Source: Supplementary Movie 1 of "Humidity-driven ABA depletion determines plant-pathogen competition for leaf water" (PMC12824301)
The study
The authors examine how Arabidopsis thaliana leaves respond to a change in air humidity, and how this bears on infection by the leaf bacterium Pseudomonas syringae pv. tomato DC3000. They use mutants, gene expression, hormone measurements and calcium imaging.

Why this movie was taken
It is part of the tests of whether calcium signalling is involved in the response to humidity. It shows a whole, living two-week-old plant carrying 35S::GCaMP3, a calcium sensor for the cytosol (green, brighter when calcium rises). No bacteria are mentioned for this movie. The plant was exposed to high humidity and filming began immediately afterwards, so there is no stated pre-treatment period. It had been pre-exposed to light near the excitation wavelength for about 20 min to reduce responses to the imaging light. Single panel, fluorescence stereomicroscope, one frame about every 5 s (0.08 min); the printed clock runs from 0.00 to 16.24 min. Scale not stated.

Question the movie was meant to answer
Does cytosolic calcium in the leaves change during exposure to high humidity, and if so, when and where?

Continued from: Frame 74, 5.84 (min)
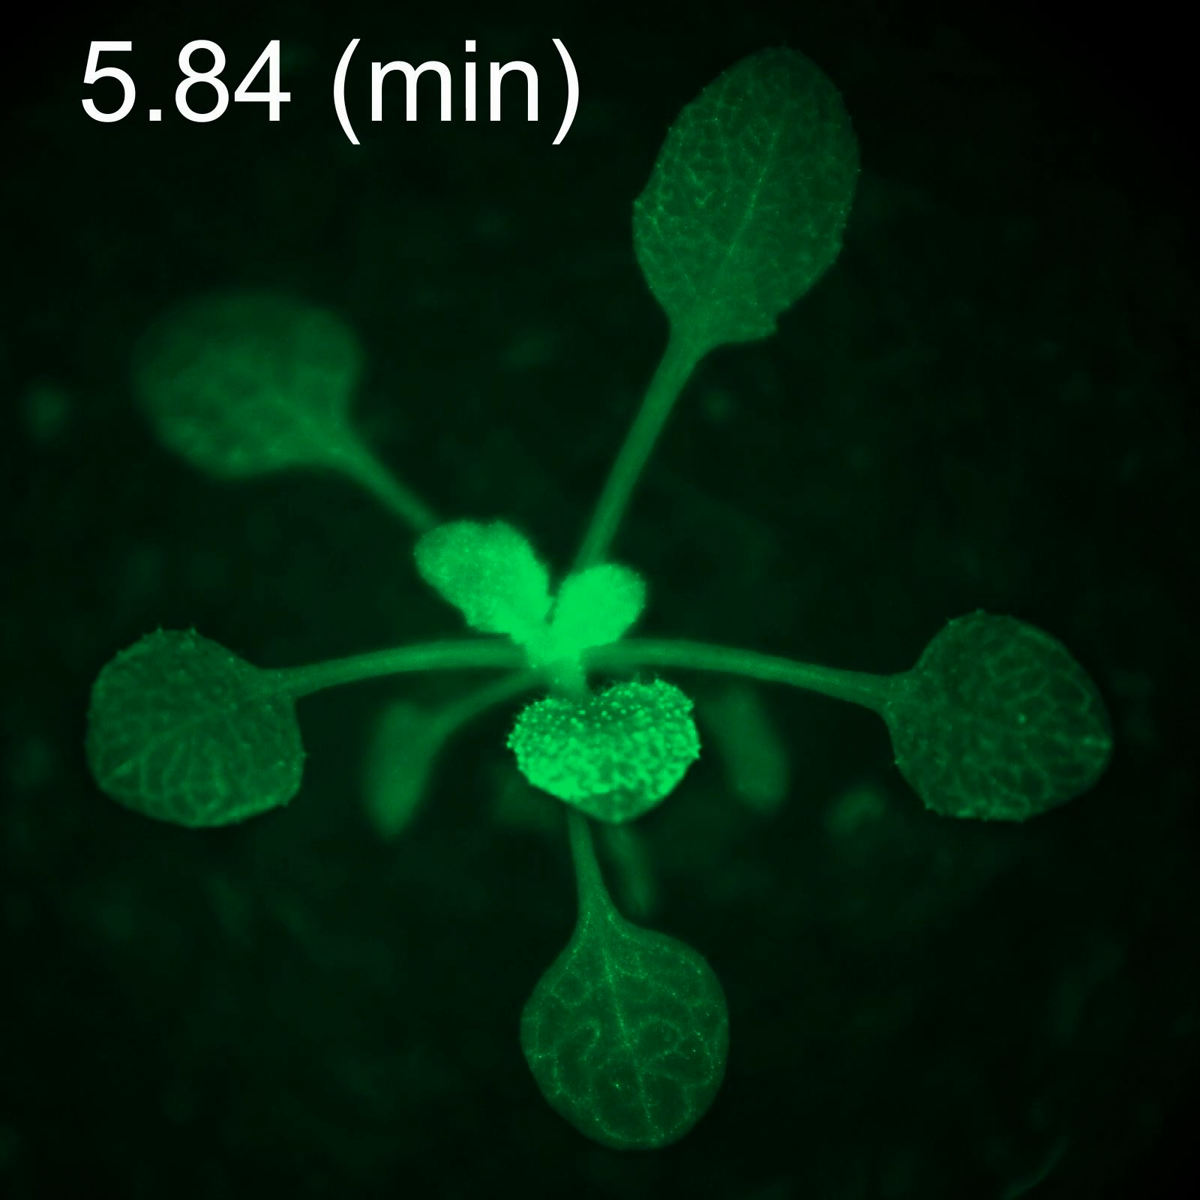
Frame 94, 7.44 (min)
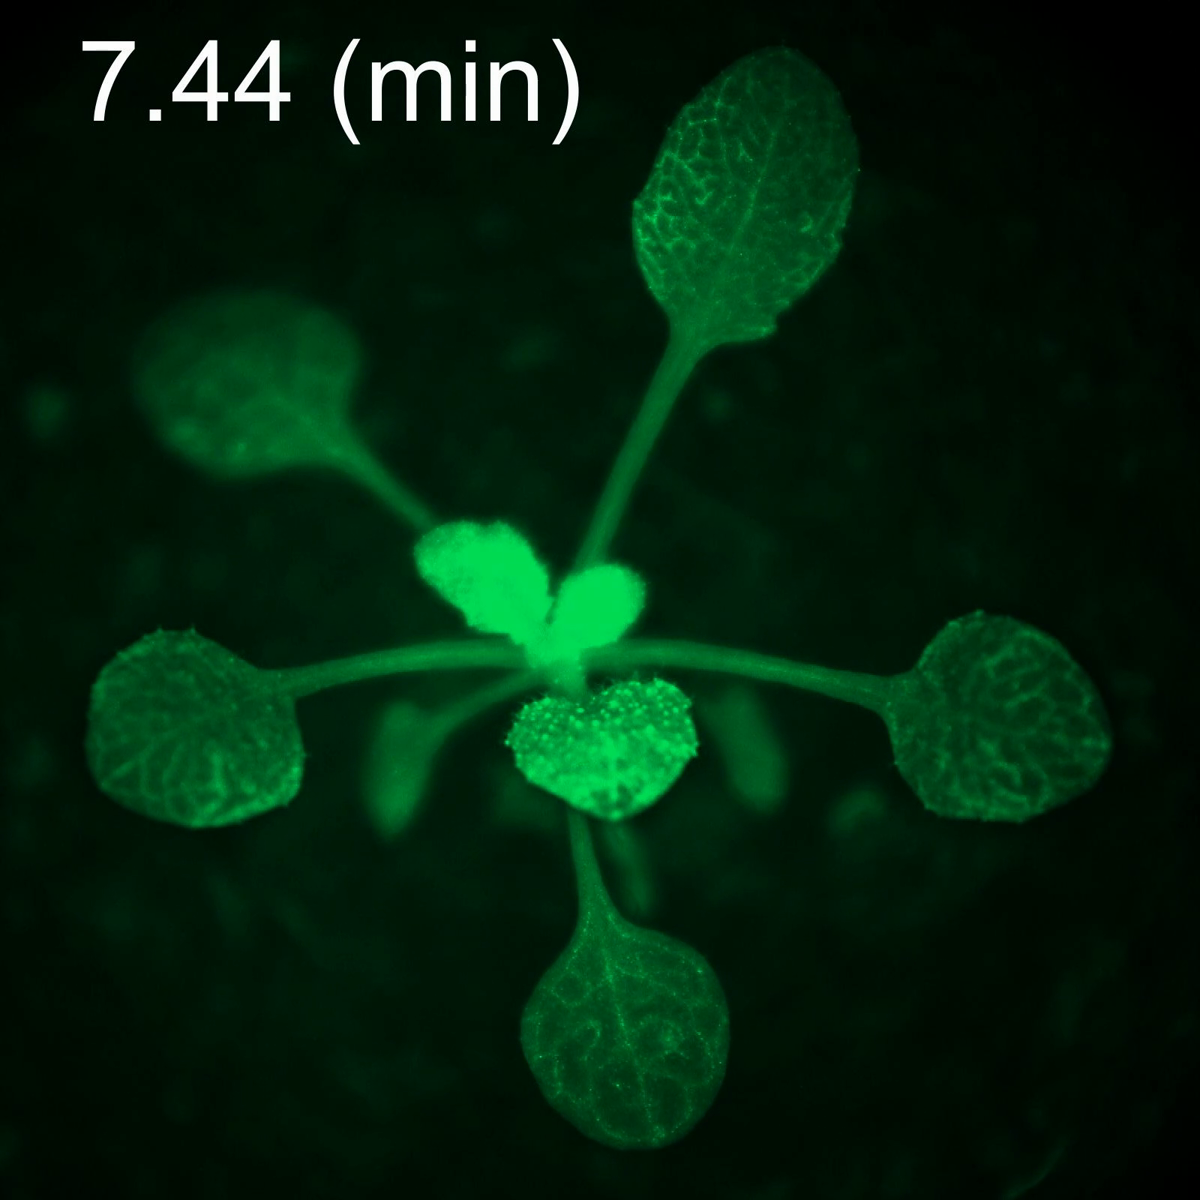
The calcium response is now strong in the youngest leaves and is taking hold in the mature true leaves. The two apical leaves continue the rise they resumed earlier, with stable outlines, until GCaMP3 nears the display limit and hides any cell-level pattern. In the trichome-studded leaf, mid-blade patches merge into more continuous tissue, so a few cell groups at the tip stand out as dark gaps. These gaps hold almost the same signal throughout while their neighbours brighten, so they are cells that have not yet responded.

The elongate mature leaf gains scattered spots by about 6.6 minutes, then a branching network, mainly on the flank to one side of its midrib. Its brightest gains lie on or beside veins more often than chance, perhaps as water status changes there. The round blades begin at their margins: one lights a strip along one lateral edge, and the other brightens along both edges with weaker vein-like gains, so the earlier quiet was only a lull. In the older blade, a spot beside the midrib flares briefly, and the site of the earlier ring begins to brighten again. Petioles still carry no visible front, favouring local triggering without excluding a signal too weak to see.

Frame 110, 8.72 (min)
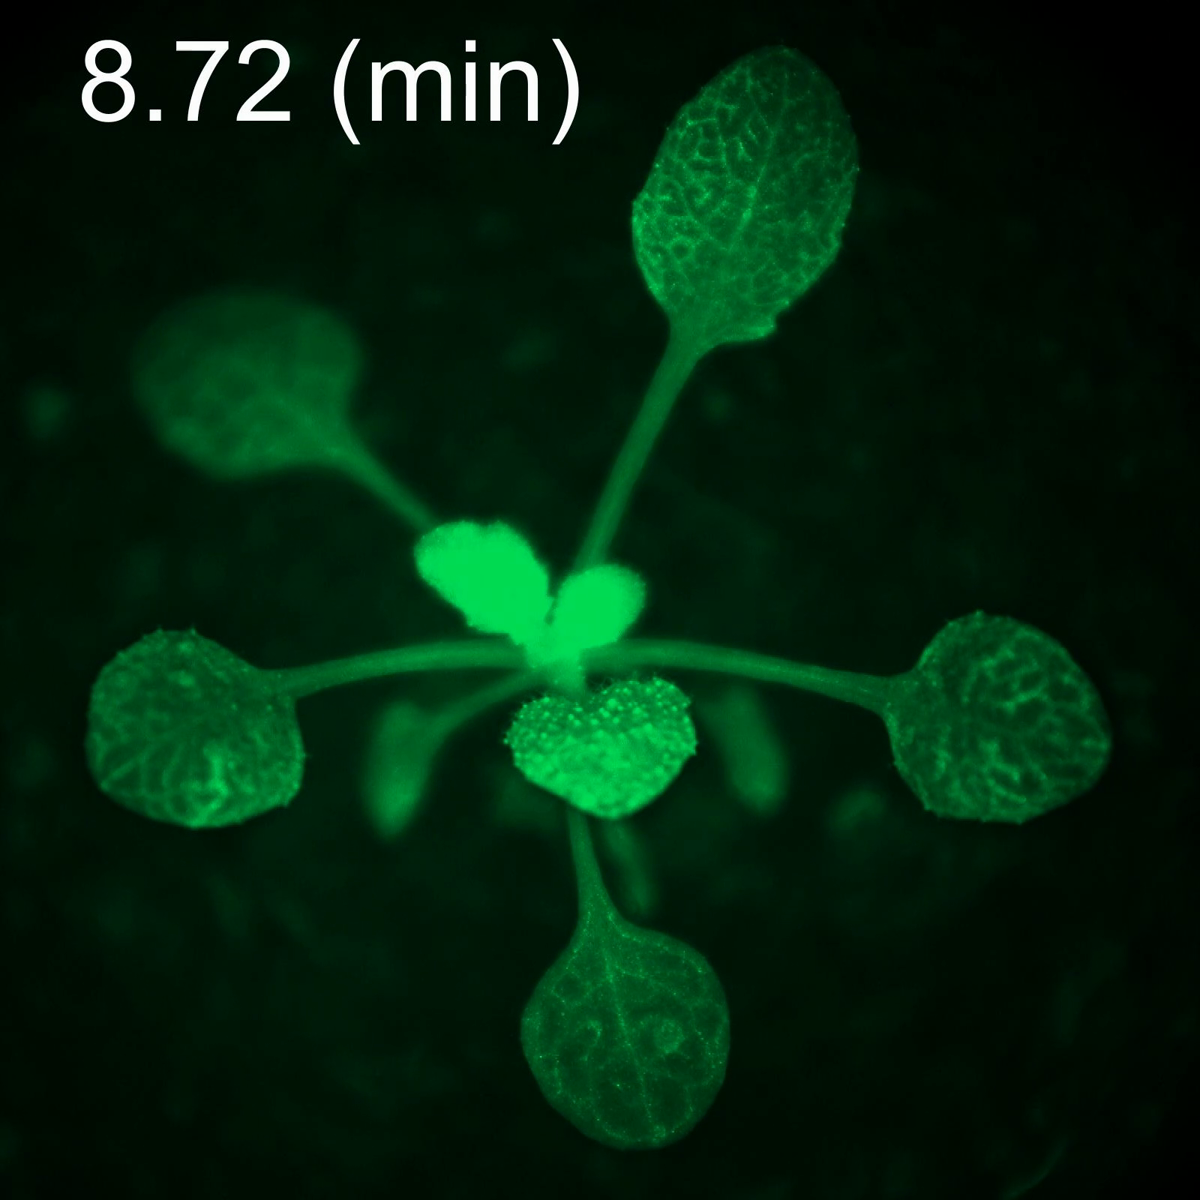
The elongate mature leaf now extends its calcium response across the midrib. GCaMP3 was strongest on one flank, but from about 7.7 minutes the branching network gradually fills in on the other half, and by 8.7 minutes it covers most of the blade. Cells in or beside minor veins still hold a slight lead in fractional gain, but tissue between them is rising almost as much, so the network partly reflects veins that were brighter from the start. New segments appear at scattered sites, and the petiole shows no clear pulse, which still favours local triggering.

The round blades are filling inward from their margins. In one, the signal moves from a strip along a lateral edge into a bright cluster deeper in that half, strongest from about 8.3 minutes, while tissue around the midrib and near the petiole lags. Recruitment from cell to cell, or edge tissue reaching a threshold first, could give this order.

In the trichome-studded leaf, the dark gaps at the tip begin to fill only from about 7.8 minutes and remain dimmer than their neighbours at 8.7 minutes, as late responders would. The older blade's ring site lights up again, suggesting it is repeatedly excitable. The apical leaves remain near the display limit.

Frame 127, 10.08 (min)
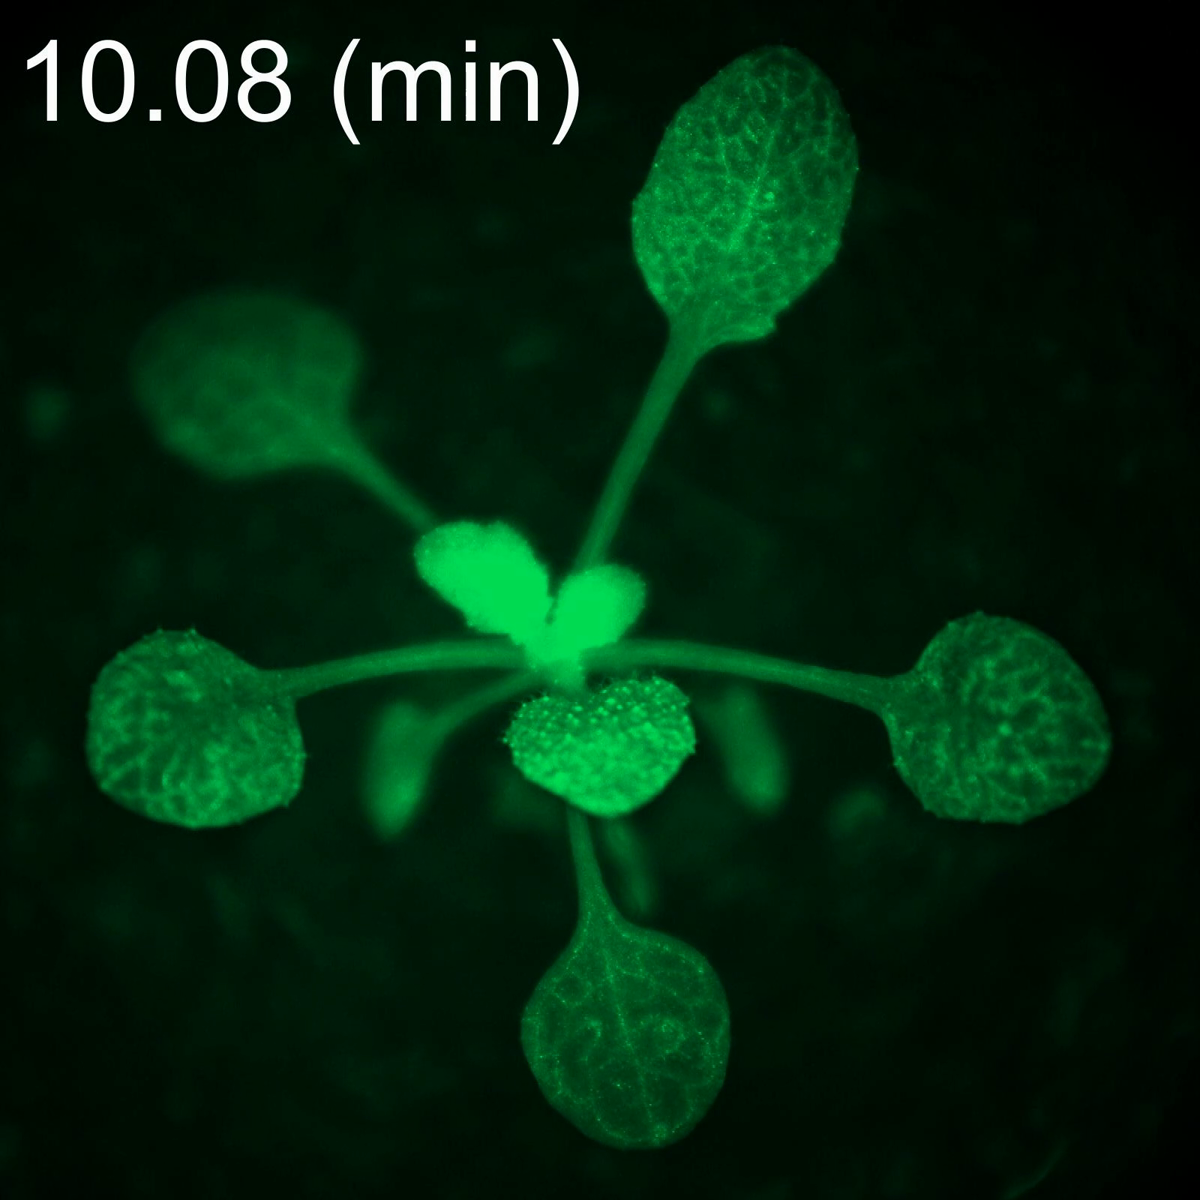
All three mature true leaves are now climbing steeply together, and the calcium response is closing in from their margins toward their midribs. In one round blade, GCaMP3 brightens in patch after patch beyond the earlier cluster and from the opposite margin as well, until much of the outer blade is filled, while the tissue along the midrib and near the petiole stays dimmer. The opposite round blade follows the same order. This gradual expansion fits short-range recruitment between adjacent cells, perhaps through plasmodesmata or released signals, but a stimulus that builds up first at the leaf edge could look similar.

The elongate leaf is spreading its calcium signal beyond the veins. Its sharp branches soften because the tissue between them catches up and slightly overtakes them in fractional gain, while the veins themselves are still rising. The response is therefore less vein-restricted than I suggested. At about 10.0 minutes a single bright point ignites beside the midrib, much like the older blade's local flare.

In the older blade, the recurrent ring fades to an arc, another cycle of elevation and clearance; its overall rise is small. The apical leaves stay near the display limit, and the petioles still show no travelling pulse.

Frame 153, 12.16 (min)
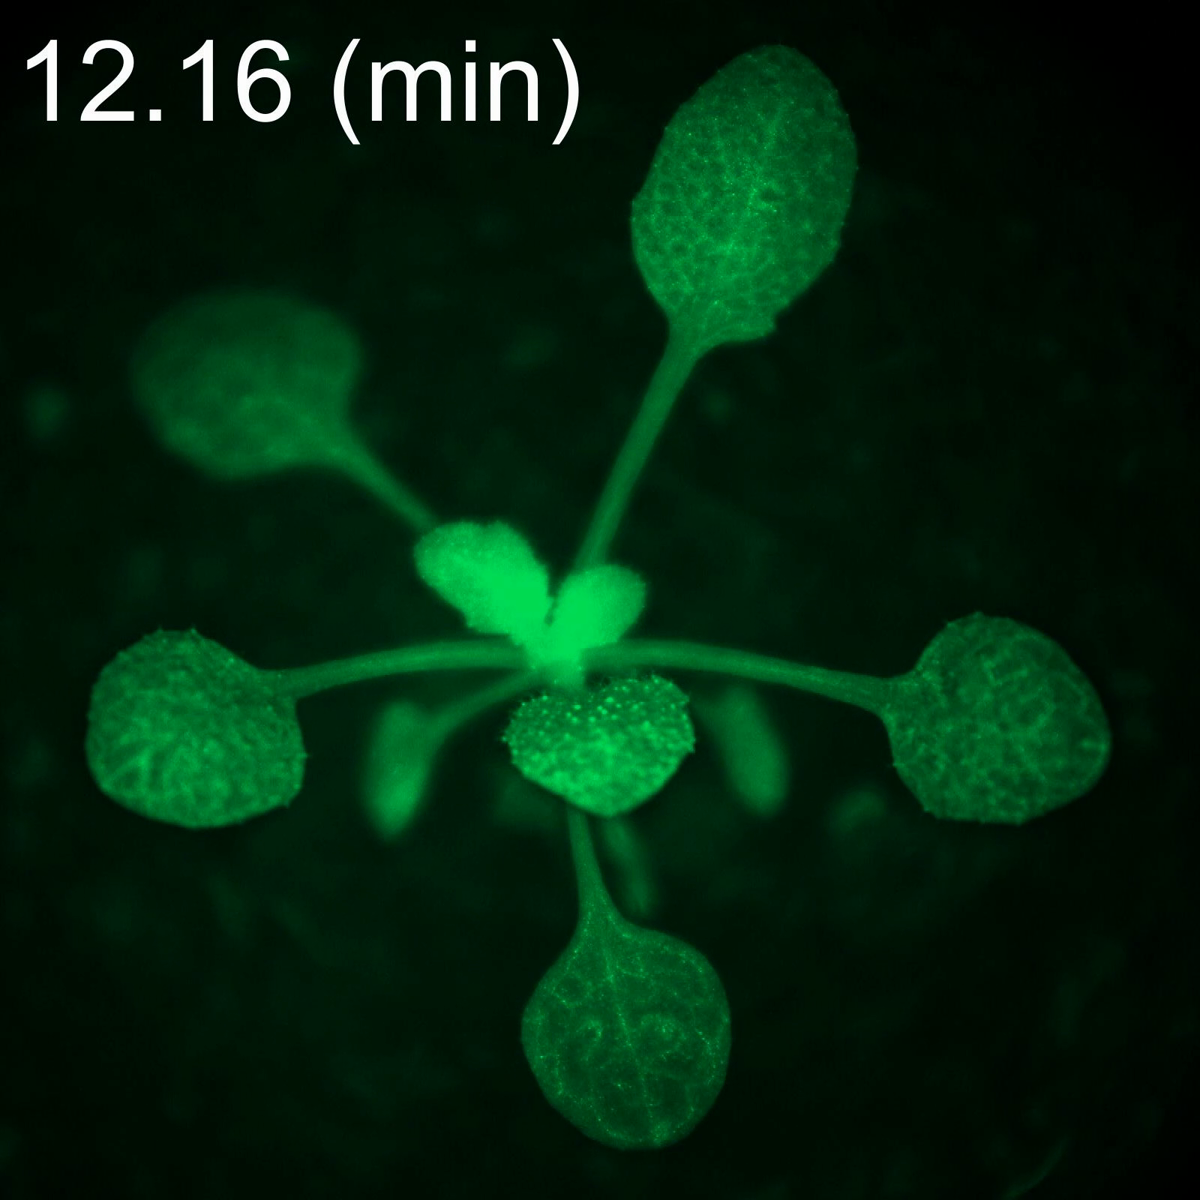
The mature true leaves reach the peak of their calcium response in this interval and begin to come down. The elongate leaf's GCaMP3 tops out at about 10.8 minutes and the round blades at about 11 to 11.6 minutes, each slightly more than double its early low. Their sharp branches dissolve into an even mottle because tissue between the veins has gained proportionally more than the veins, and the last areas to rise, near the midribs, are also among the last to peak. Clearance by pumps is probably now catching up with entry in the early responders.

The bright point beside the elongate leaf's midrib opens into a ring whose rim spreads outward for over a minute, fades by about 12 minutes, and leaves the patch at its centre darker than its surroundings. This resembles the older blade's first ring and fits a short-range wave in which each cell triggers its neighbours and then clears its calcium.

The larger apical leaf dims enough to regain some texture, and the trichome-studded leaf declines while many trichome points stay bright. The narrow out-of-focus leaves beneath the rosette remain elevated. The petioles hardly change, so sensor fading alone is unlikely to explain this selective decline, though it may contribute.

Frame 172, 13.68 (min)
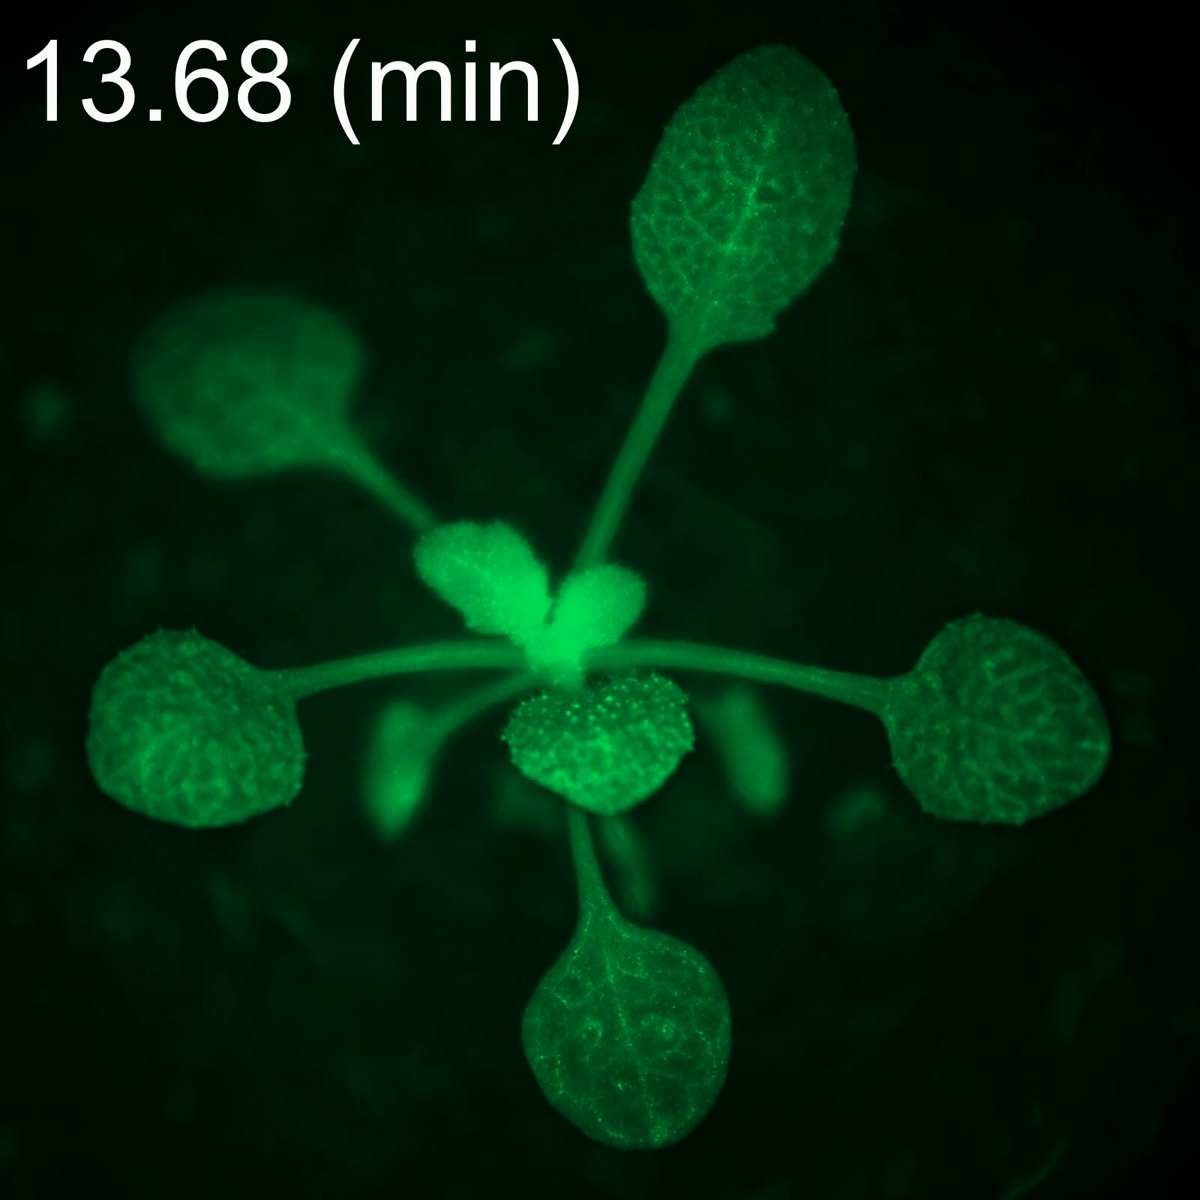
The mature true leaves are now clearing calcium across their whole blades, and a vein-centred pattern returns in the elongate leaf as they do. GCaMP3 has been falling there since about 11 minutes in veins and interveinal tissue alike, but between the veins it falls proportionally further, so by 13.7 minutes the midrib and branching minor veins stand out again. Interveinal cells are probably returning faster after their larger rise; nothing shows a new entry along the veins. The patch inside the former ring beside the midrib stays darker than its surroundings and is bounded by veins, as if cells there had cleared their calcium below the level of their neighbours. One round blade regains a similar network across its outer part, while the opposite one keeps a soft mottle. Sensor fading alone would not restore such patterns.

In the older blade, the arcs flanking the midrib shrink to compact spots, though the blade as a whole stays near its modest maximum. The larger apical leaf dims further, and the trichome-studded leaf keeps bright points above patchy tissue. The petioles remain steady, so the leaves still appear to regulate calcium locally.

